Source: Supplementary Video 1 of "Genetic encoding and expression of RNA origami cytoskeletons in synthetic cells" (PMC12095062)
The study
The authors test whether RNA origami, RNA designed to fold as it is transcribed, can be made from a DNA template inside giant unilamellar lipid vesicles (GUVs), using one protein enzyme, T7 RNA polymerase. There are no living cells.

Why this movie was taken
It tests external nucleotide feeding as a trigger for transcription. GUVs hold the DNA template for the 3H-4DT-iSpi tile, the polymerase and the pore protein α-haemolysin, meant to let small molecules through. They were first kept 2 h in feeding solution with 6 mM Mg2+, DFHBI-1T dye and no rNTPs; 4 mM rNTPs were then added outside and filming began, at 37 °C. Confocal time-lapse, single panel. Blue: membrane dye DiD. Orange: DFHBI-1T, which fluoresces when bound to the iSpinach aptamer on the RNA (colours as in the paper's matching figure). Printed clock 00:00 to 04:00 (h:min); 121 frames, so about 2 min apart. Scale bar 20 µm.

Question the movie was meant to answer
After rNTPs are added outside, does the orange signal change over time, and where, inside or outside the vesicles?

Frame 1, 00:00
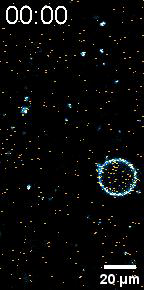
The giant vesicle is a cell-sized reaction chamber. Its lipid bilayer, marked by DiD, encloses the DNA template and T7 RNA polymerase, which are too large to leave through α-haemolysin. That pore's channel, known from other work to be about 1.4 nm at its narrowest [PMC3913706], should admit rNTPs, Mg2+ and DFHBI-1T. Once supplied with rNTPs, the polymerase should copy the template into RNA that folds as it emerges, and each folded iSpinach aptamer should hold DFHBI-1T rigid enough to fluoresce. The dye signal therefore reports folded aptamer, not all RNA and not the tile's complete shape. The experiment withholds the substrate and then supplies it from outside, testing whether nucleotide entry can start transcription.

At 00:00 the system is poised but essentially off. One intact, round vesicle about 24 µm across holds a closed membrane, with small DiD-positive bodies outside, probably lipid debris or tiny vesicles. The DFHBI-1T channel shows only isolated specks. Those outside are mostly detector noise and cover about 1% of the solution. The lumen is still sparse but several times denser, about 8%, which may be background from dye with the encapsulated DNA or protein, membrane signal from above and below, or a trace of early RNA; one frame cannot separate these. Pore activity is not yet demonstrated.

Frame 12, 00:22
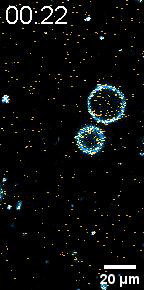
Transcription has not yet produced a detectable rise in folded iSpinach RNA: 22 min into filming, the large vesicle's lumen still shows only sparse DFHBI-1T specks, with no sustained rise above the flicker. The lumen keeps its excess over the outside solution without adding to it, which weakens the idea that it was early RNA at 00:00 and favours background. In other work, T7 polymerase copies a short template within seconds to minutes, and small molecules would cross a 24 µm lumen in about a second. The delay therefore probably reflects slow rNTP entry through few α-haemolysin pores, or aptamer still below detection; the frames cannot separate these.

The membrane stays closed and its diameter steady, so adding rNTPs caused no obvious osmotic damage. The vesicle, probably the same one, shifted early and then settled. A second, about 18 µm across, drifted in from about 00:14 and now lies beside it, an arrival rather than division. Its thick, diffuse DiD rim suggests a section away from its equator, so rim specks there are not evidence of RNA.

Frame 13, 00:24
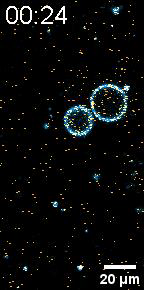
Transcription still yields no detectable folded aptamer at 00:24. Both lumens show only scattered DFHBI-1T specks, no more than the frame-to-frame flicker, and neither vesicle outpaces the other, so nothing yet separates slow rNTP entry from aptamer below detection.

What changed is the vesicles' arrangement. The smaller vesicle moved about 14 µm around its neighbour's flank, while the larger shifted only 1 to 2 µm. Diffusion would typically carry an 18 µm sphere roughly 4 µm in 2 min, so slow flow in the chamber probably carried it, while the larger vesicle may be resting more firmly on the surface. The two now touch or nearly touch, but their DiD rims remain distinct, with no sign of fusion or shared lumen; they remain two separate reaction chambers. A small DiD-positive body now abuts the larger vesicle, more likely drifting lipid debris than a bud, since similar bodies have changed position throughout the surrounding solution.

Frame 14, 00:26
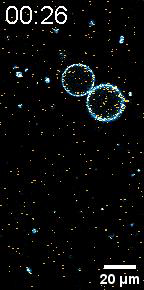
Neither reaction chamber has yet built up detectable folded iSpinach RNA at 00:26. The DFHBI-1T specks in both lumens remain sparse and within the flicker. A few stronger ones cluster at the larger vesicle's edge beside small DiD-positive bodies, but in a single frame they could be noise or dye in lipid, so they are not evidence of transcription.

The smaller vesicle has swung about 70° around its nearly stationary neighbour, some 25 µm in 2 min, so flow still probably dominates over diffusion. The distance between their centres stays near 22 µm, which suggests it rolled around while loosely held, though a different vesicle taking its place cannot be excluded. If it is the same one, its now thin, crisp rim and 20 µm width mean the section lies nearer its equator; the earlier 18 µm was then an underestimate, and this is not growth. The membranes touch without visible fusion. The body that abutted the larger vesicle is no longer in place, which fits drifting debris better than a bud.

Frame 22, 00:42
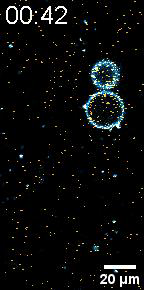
Transcription has still not raised folded iSpinach RNA clearly above background at 00:42. DFHBI-1T specks in the larger lumen look somewhat denser around 00:36 to 00:40, then thin out again, so any early RNA remains within the flicker. Specks near the smaller vesicle's rim are hard to credit as aptamer because its membrane is blurred. The outside solution shows no rise either, so there is no sign of RNA made or leaked there.

The two chambers now behave as a loosely held pair. The smaller one shifted about 28° around its neighbour by 00:28, then only some 20° more over 14 min, with centres about 22 µm apart. This slowing fits weak membrane contact under gentler flow; both rims persist without visible fusion.

The smaller vesicle's return at 00:28 to a diffuse, 18 µm outline makes the earlier reading of 00:26 less secure: that crisp 20 µm vesicle was either this one briefly at another height or a different vesicle.

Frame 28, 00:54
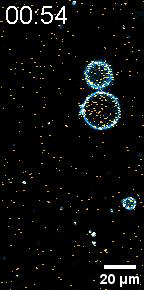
The larger chamber may be starting to accumulate folded iSpinach RNA. From 00:44 to 00:54, DFHBI-1T specks spread through its lumen and stay denser than in the solution outside, whereas earlier increases faded. The excess is small and uneven from frame to frame, so this is a tentative onset. If it continues, it would fit rNTPs entering through α-haemolysin and the polymerase slowly building RNA to a detectable level. The outside shows no matching rise, which argues against a general brightening or leaked RNA. The smaller vesicle is harder to read because specks overlap its broad membrane signal.

Both chambers keep their size and separate rims, with centres still about 22 µm apart; the pair shifts only a few micrometres. The smaller rim sharpens somewhat at about 18 µm across, making the crisp 20 µm vesicle at 00:26 more likely a different one. A third vesicle, about 8 µm wide, appears as a blur at 00:52 and a ring at 00:54, so it probably drifted into focus.

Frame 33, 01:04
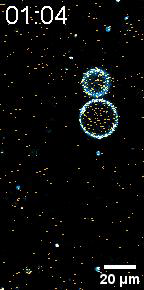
The larger chamber probably now holds a small pool of folded iSpinach RNA, but the rise is still barely above the flicker. Its DFHBI-1T signal falls close to the starting level from 00:58 to 01:02, then recovers, and at 01:04 specks fill the lumen more densely again. The evidence lies in the average, which since 00:44 has run above that of the first 40 min, rather than in an unbroken excess or a steep climb; onset remains tentative. Late dye entry is a less likely cause, since DFHBI-1T was already supplied for 2 h before filming. The specks spread across the lumen without a lasting cluster, as expected of RNA diffusing freely, though the signal is too sparse to exclude small assemblies. The smaller chamber's lumen signal still comes and goes, falling at 01:02, so no onset is clear there.

Both vesicles drift about 5 µm in the same direction, keeping their spacing and separate rims, which strengthens the case for weak adhesion without fusion. The third vesicle drifts away, blurs at 00:58 and is gone by 01:00, probably leaving the focal plane rather than bursting.

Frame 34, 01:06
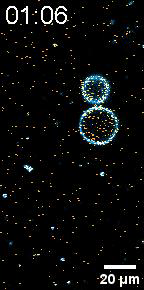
The larger chamber keeps its small pool of probable folded iSpinach RNA but does not visibly add to it in these 2 min. DFHBI-1T specks still fill its lumen more densely than the solution outside, which supports persistence over a passing flicker. A few stronger specks gather near the membrane on the side away from its neighbour; one frame cannot tell RNA assembly or membrane binding from noise. In the smaller chamber, specks lie mostly along its broad DiD rim, so its transcription remains unreadable.

Both vesicles move about 4 µm along nearly the same path, keeping their sizes and 22 to 23 µm spacing. Weak adhesion would explain this, but shared flow or stage drift could too, so joint motion alone is weaker evidence for adhesion than I suggested at 01:04. The rims stay separate, without visible fusion.

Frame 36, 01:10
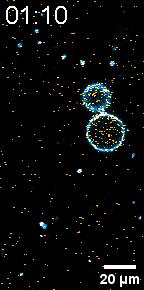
The larger chamber probably keeps, and may be slowly enlarging, its pool of folded iSpinach RNA. At 01:08 its DFHBI-1T signal is no stronger than before, but by 01:10 specks fill the lumen somewhat more densely and brightly, while the outside solution stays sparse. One such step is still close to the flicker, but it fits polymerase working on rNTPs that entered through α-haemolysin, with the RNA too large to leave. The stronger specks near the membrane at 01:06 did not last, which favours noise over membrane-bound RNA; a bright spot mid-lumen now deserves the same caution.

The smaller chamber shows interior specks too, but its outline is unchanged and DiD haze still spreads over its lumen, as in a section well away from its equator, so RNA and membrane signal cannot be separated.

The vesicles drift 5 to 6 µm, and after 01:08 their axis turns about 10° while spacing stays near 22 µm. Shared drift alone would not turn them, so weak adhesion regains some support. Their rims remain separate.

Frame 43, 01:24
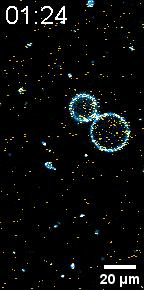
The larger chamber keeps its probable pool of folded iSpinach RNA and is probably enlarging it slowly. From 01:12 to 01:22 DFHBI-1T specks cover about 10 to 12% of the lumen, against about 6% in the first 20 min, while the outside solution stays near 1%. The thinner signal at 01:24 is a single low frame of the size the flicker produces, so it does not show loss or a pause; polymerase working slowly on entering rNTPs, with the membrane retaining the product, fits best. Brief clusters appear in different places, which argues against a stable RNA assembly. The smaller chamber shows some interior specks throughout, but its broad DiD signal still prevents a secure reading.

The smaller vesicle swings about 30° around its neighbour, always in the same direction and fastest from 01:12 to 01:16. The larger moves only 2 to 3 µm and spacing stays near 22 µm, strengthening the case for weak adhesion: fluid bilayers can slide or roll while staying attached. Sizes hold and both rims persist, without visible fusion.

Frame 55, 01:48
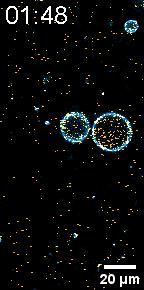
The larger chamber now probably holds more folded iSpinach RNA than at 01:24. Its DFHBI-1T signal is strong at 01:34, 01:38 and 01:44 and weaker between, and by 01:48 brighter specks crowd the lumen at about twice the cover of the first 20 min. The outside solution stays sparse. This gradual gain under a large flicker suggests continuing synthesis: rNTPs probably still enter through α-haemolysin, and the membrane retains the product. The RNA signal remains spread through the lumen, with no lasting cluster. The smaller chamber shows no comparable rise; it may have received less template, polymerase or pore, although its broad DiD rim still limits the reading.

The smaller vesicle swings about 35° around its nearly stationary neighbour, mostly after 01:32. Spacing widens by only about 1 µm, although a dark gap separates the rims at 01:46 to 01:48. Because the smaller vesicle is cut away from its equator, the two may still touch outside this optical plane, so their adhesion is less certain here but not disproved. There is no visible fusion.

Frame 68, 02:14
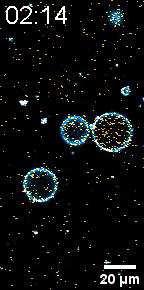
The larger chamber keeps its probable pool of folded iSpinach RNA and may be adding to it slowly. Its DFHBI-1T signal dips around 02:00 and 02:04, peaks at 02:06, and at 02:14 is close to its 01:48 level; only the average over many frames creeps up. The outside solution stays sparse, so there is still no sign of leaked RNA.

A newly arrived vesicle, about 21 µm across and in view by 02:06, offers a useful comparison. Its thin DiD rim suggests a near-equatorial section, yet its lumen specks are about half as dense as the larger chamber's, close to what that chamber showed in its first 20 min. Since both share the same outside solution, it probably has less template, active polymerase or working pore, as random encapsulation and insertion would produce. The smaller chamber again shows no clear rise.

The pair stops separating: spacing holds near 23 µm and swinging almost ceases, weakening any suggestion that they were parting. From 01:50 a DiD-positive body sits on and off in their gap, perhaps a small vesicle or lipid bridge tethering them; both rims persist without visible fusion.

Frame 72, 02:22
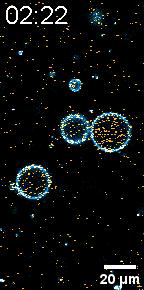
The larger chamber keeps its probable pool of folded iSpinach RNA, probably with a small gain: its DFHBI-1T specks thin for one frame at 02:20, then at 02:22 are as dense as in any frame so far, while the interval's average stays only slightly above the preceding one. Loss of RNA followed by rapid resynthesis is an unlikely cause of such a brief dip; noise is simpler. The outside solution remains sparse.

The 21 µm vesicle shows more lumen specks at 02:20 and 02:22, still well below the larger chamber. This may be a late, slow onset of transcription, so my comparison at 02:14 needs caution until it persists. The smaller chamber shows no clear rise.

The pair draws about 1 µm closer after 02:18. The body in their gap is absent from this plane at 02:18, yet they stay together, so it is unlikely to be their only tether. Another DiD-positive body appears on the 21 µm vesicle's flank at 02:18 and shifts along its rim while staying attached, probably a docked small vesicle or lipid aggregate, since a bud was not seen forming.

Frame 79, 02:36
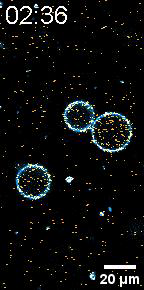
The larger chamber retains its probable pool of folded iSpinach RNA. Its DFHBI-1T specks thin at 02:26, peak at 02:32 and thin again by 02:36, around an average close to that of the preceding 20 min. Fourteen minutes is too short to tell a pause from the slow build-up seen so far, because the gain expected at that pace is smaller than the frame-to-frame flicker. The 21 µm vesicle's weaker lumen signal also comes and goes, so the late onset I suggested at 02:22 is not confirmed. The smaller chamber's rim sharpens, giving a wider and more readable section about 19 µm across; its lumen holds few specks, strengthening the case for little or no RNA there. The outside stays sparse.

The smaller chamber swings about 20° around its neighbour, back the way it came earlier and mostly after 02:34, with spacing still near 22 to 23 µm. The DiD-positive body in their gap, bright until 02:28, is gone from this plane beforehand; it may have been restraining them. The 21 µm vesicle's attached bodies also disappear by 02:34, while its outline stays intact, as expected if they were loosely docked.

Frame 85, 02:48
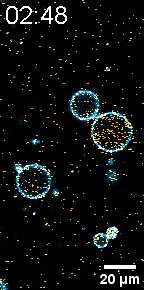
The larger chamber still holds its probable pool of folded iSpinach RNA. Its DFHBI-1T specks are moderate from 02:38 to 02:42 and denser at 02:44 and 02:48, within the range of earlier peaks, while the outside solution stays sparse. The lower frames around 02:36 were therefore flicker rather than loss of RNA, and slow continuing synthesis remains as likely as before. The smaller chamber gives its clearest reading yet: at 02:46 a thin, crisp rim about 20 µm across encloses an almost empty lumen, so it has little or no detectable product. The 21 µm vesicle stays intermediate and variable. Such differences fit unequal loading or pore insertion.

That crisp rim also reopens 00:26: the vesicle seen then, though about 1 µm wider, may have been this one after all, cut nearer its equator.

The smaller chamber swings about 18° further back around its neighbour, pausing from 02:40 to 02:44 before a roughly 10° step. Spacing widens by 1 to 1.5 µm, yet DiD signal bridges the junction from 02:42, probably tethering lipid. Both rims persist without visible fusion.

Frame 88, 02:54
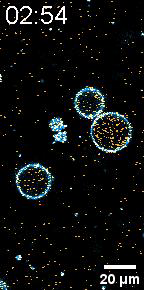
The larger chamber's pool of folded iSpinach RNA is probably still growing slowly. Its DFHBI-1T specks look finer and weaker at 02:50, then dense and strong at 02:52 and 02:54, slightly above 02:48. The outside solution stays sparse, so the RNA is still confined. The 21 µm vesicle shows an intermediate lumen signal in every frame here, which gives the late, slow onset suggested at 02:22 some renewed support. The smaller chamber's specks lie mostly on its rim, so little or no product is detectable.

The smaller chamber swings about 9° more around its neighbour, in small steps, and spacing narrows by roughly 1 µm, so the widening at 02:48 was not a separation. Both rims persist without visible fusion.

A pair of small DiD-positive bodies, if the same throughout, travels about 23 to 27 µm every 2 min along one path, too directed for diffusion. The larger chamber and the 21 µm vesicle barely move in this flow, so they are probably settled on the surface.

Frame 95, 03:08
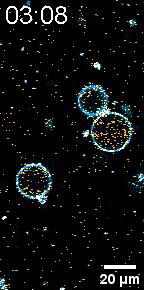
The larger chamber keeps adding slowly to its probable pool of folded iSpinach RNA. Its DFHBI-1T specks thin at 02:56, then remain dense from 02:58 to 03:08, so although no single frame stands far above 02:54, low frames have become rarer and the average is higher than over the previous quarter hour. The outside solution stays sparse, with the membrane still retaining the product. The 21 µm vesicle keeps its weaker lumen signal, and stronger specks at 03:08 need to persist before they count as a gain. The smaller chamber is almost empty at 03:04, supporting little or no detectable RNA there.

The smaller chamber holds its place until 03:04, then swings about 7° around its neighbour by 03:08, even as DiD signal thickens at their junction. That weakens my suggestion at 02:36 that lipid lodged there restrains them. Both rims persist without visible fusion.

The travelling DiD-positive bodies stay together on their way out, and one resolves into a ring by 03:00, so at least that one is a small vesicle. Another body rests against the 21 µm vesicle at 03:08, probably docked there by the flow.

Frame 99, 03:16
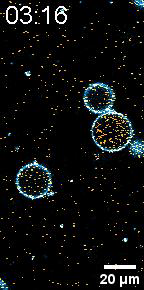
The larger chamber keeps its probable pool of folded iSpinach RNA. Its DFHBI-1T specks stay dense in every frame to 03:16, the last being the strongest, but over these few minutes any gain is within the flicker. Clusters near the membrane change sides between frames, which again favours noise over stable RNA assemblies. The outside solution remains sparse. The 21 µm vesicle keeps its weaker, fairly even signal, so the stronger specks at 03:08 were not the start of a steep climb; the smaller chamber still shows little or no product.

The smaller chamber swings about 8° around its neighbour in small, steady steps. Spacing stays near 22 µm while DiD signal bridges the junction, so this lipid link, if real, is fluid enough to allow sliding or rolling.

A vesicle roughly 12 µm wide comes into focus by 03:14 and touches or nearly touches the larger chamber by 03:16, without visible fusion. DiD fills its profile, suggesting a section near its cap or nested membranes, so its RNA content is unreadable.

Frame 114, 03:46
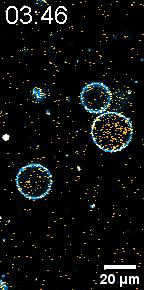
The larger chamber has added further folded iSpinach RNA. Its DFHBI-1T signal dips at 03:24, 03:28 and 03:36, but from 03:38 every frame matches or exceeds the earlier peaks, with specks covering about 20% of the lumen against about 16% around 03:16. Synthesis therefore probably continues, with rNTPs still reaching active polymerase. With the outside solution still near 1%, the membrane appears to retain the product. The 21 µm vesicle's weaker, variable signal now averages slightly above its level at 02:06 to 02:48, which fits slow synthesis there too. The smaller chamber's thin rim encloses few specks and shows no gain, as unequal loading or pore insertion would produce.

The smaller chamber creeps a few degrees on around its neighbour until 03:24, then reverses by about 8° by 03:36 and stops. The thick DiD-positive lipid at their junction is gone by 03:26, yet the pair stays together, so it was not their only link, although spacing widens by roughly 1 µm. Both rims persist without visible fusion.

The 12 µm vesicle has left the larger chamber's flank by 03:26, so any contact was transient. A diffuse DiD-positive body beside the smaller chamber at 03:32 to 03:36 may be the same vesicle; it then fades, probably leaving focus.

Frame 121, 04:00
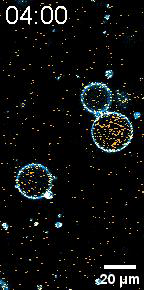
The larger chamber ends the movie with its probable pool of folded iSpinach RNA confined and still growing. DFHBI-1T specks stay dense in every frame since 03:46 and reach their highest cover at 04:00, about 23% of the lumen, so transcription has probably not stopped. Streaks among them change position between frames and mostly lie in one direction, as do those outside, so they are probably scan noise, not RNA fibres. The 21 µm vesicle stays intermediate, and the smaller chamber shows little product.

Over four hours, specks in the larger vesicle have risen from about 6% of the lumen to about 20%, while the outside stayed near 1%. This fits external rNTPs starting internal transcription, with unequal loading or pore insertion setting each yield. Without a vesicle lacking pores or rNTPs here, entry through α-haemolysin remains inferred.

The larger chamber's outline is also about 10% wider than at the start, with a slightly thinner rim. Bilayers stretch only a few per cent, so its section has probably moved nearer its equator, though some swelling using spare membrane cannot be excluded.

The pair barely moves, and DiD-positive lipid thickens at their junction by 03:58, without visible fusion. The diffuse body beside them remains faintly visible. Another body docks on the 21 µm vesicle by 04:00.

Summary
Each giant vesicle is a closed reaction chamber. Its membrane holds DNA template and T7 RNA polymerase, while α-haemolysin should let rNTPs in. Folded iSpinach on the new RNA makes DFHBI-1T fluoresce, so the signal reports aptamer, not tile shape.

In the first 20 min the larger chamber showed only sparse lumen specks, covering about 6% of its area against 1% outside, and it stayed within flicker until about 00:42. A rise became detectable from 00:44, reached about 12% by 01:40 to 02:00 and about 16% by 03:00 to 03:18, and stood near 20% from 03:38, with the highest frame at 04:00. The climb is slow and roughly steady, with no plateau; dips lasting a frame or two are flicker. The RNA is thus probably made slowly throughout and kept inside by the membrane. The solution outside stayed near 1%.

A 21 µm vesicle, in view by 02:06, held a weaker signal that gained only slightly; the larger chamber's smaller companion showed no gain. The smaller chamber swung around the larger one, first one way and later back, without visible fusion. Both remained intact, so feeding caused no obvious osmotic rupture. All three outlines widened by roughly 5 to 20% as their rims thinned, probably because the sections moved nearer their equators.

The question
The movie answers it partly. The DFHBI-1T signal does change, and the gain is inside: the larger chamber's lumen goes from sparse specks at 00:00, through a slight excess at 00:54 and a clearer one at 01:48, to dense specks at 02:48 and denser still at 04:00, about a threefold rise. The outside solution shows no matching rise, only a drift of a few tenths of a per cent in cover.

The exact onset is uncertain because the signal is speckled and flickers; a straight rise from the start fits nearly as well as a delayed one. The response is clear in only one vesicle, weaker in another with no early baseline, and absent or undetectable in a third. The third was cut through a changing section too, yet did not brighten, so section alone does not explain the rise. The timing fits transcription triggered by rNTP entry, but without vesicles lacking pores, rNTPs or template, the cause and the route remain inferred.

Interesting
1. Vesicles in the same feeding solution differ strongly at 02:48 and 04:00. This could mean unequal loading of template or polymerase, or unequal pore insertion. I am fairly sure of the difference, not its cause. Label the DNA, polymerase and pore, then compare them with yield across many vesicles.

2. The larger chamber's signal is still climbing after four hours. In closed test-tube reactions with a short template, T7 product levels off [PMC7948468], so a steady rise may mean that pores keep replenishing rNTPs, or that little template or polymerase is working. The study's iSpi-tile movie, fed the same way, also shows vesicles still brightening at its end. High confidence in the continued rise, low in what limits it. Vary pore concentration, remove rNTPs midway, and measure RNA directly.

3. Two chambers stay together for over three hours while one moves around the other and later reverses, sometimes with DiD signal at their junction. A fluid adhesion or lipid tether could allow sliding or rolling. Moderate confidence in attachment, low in mechanism. Use z-stacks, gentle flow or micropipette pulling, and a lipid-mixing assay with differently labelled membranes.

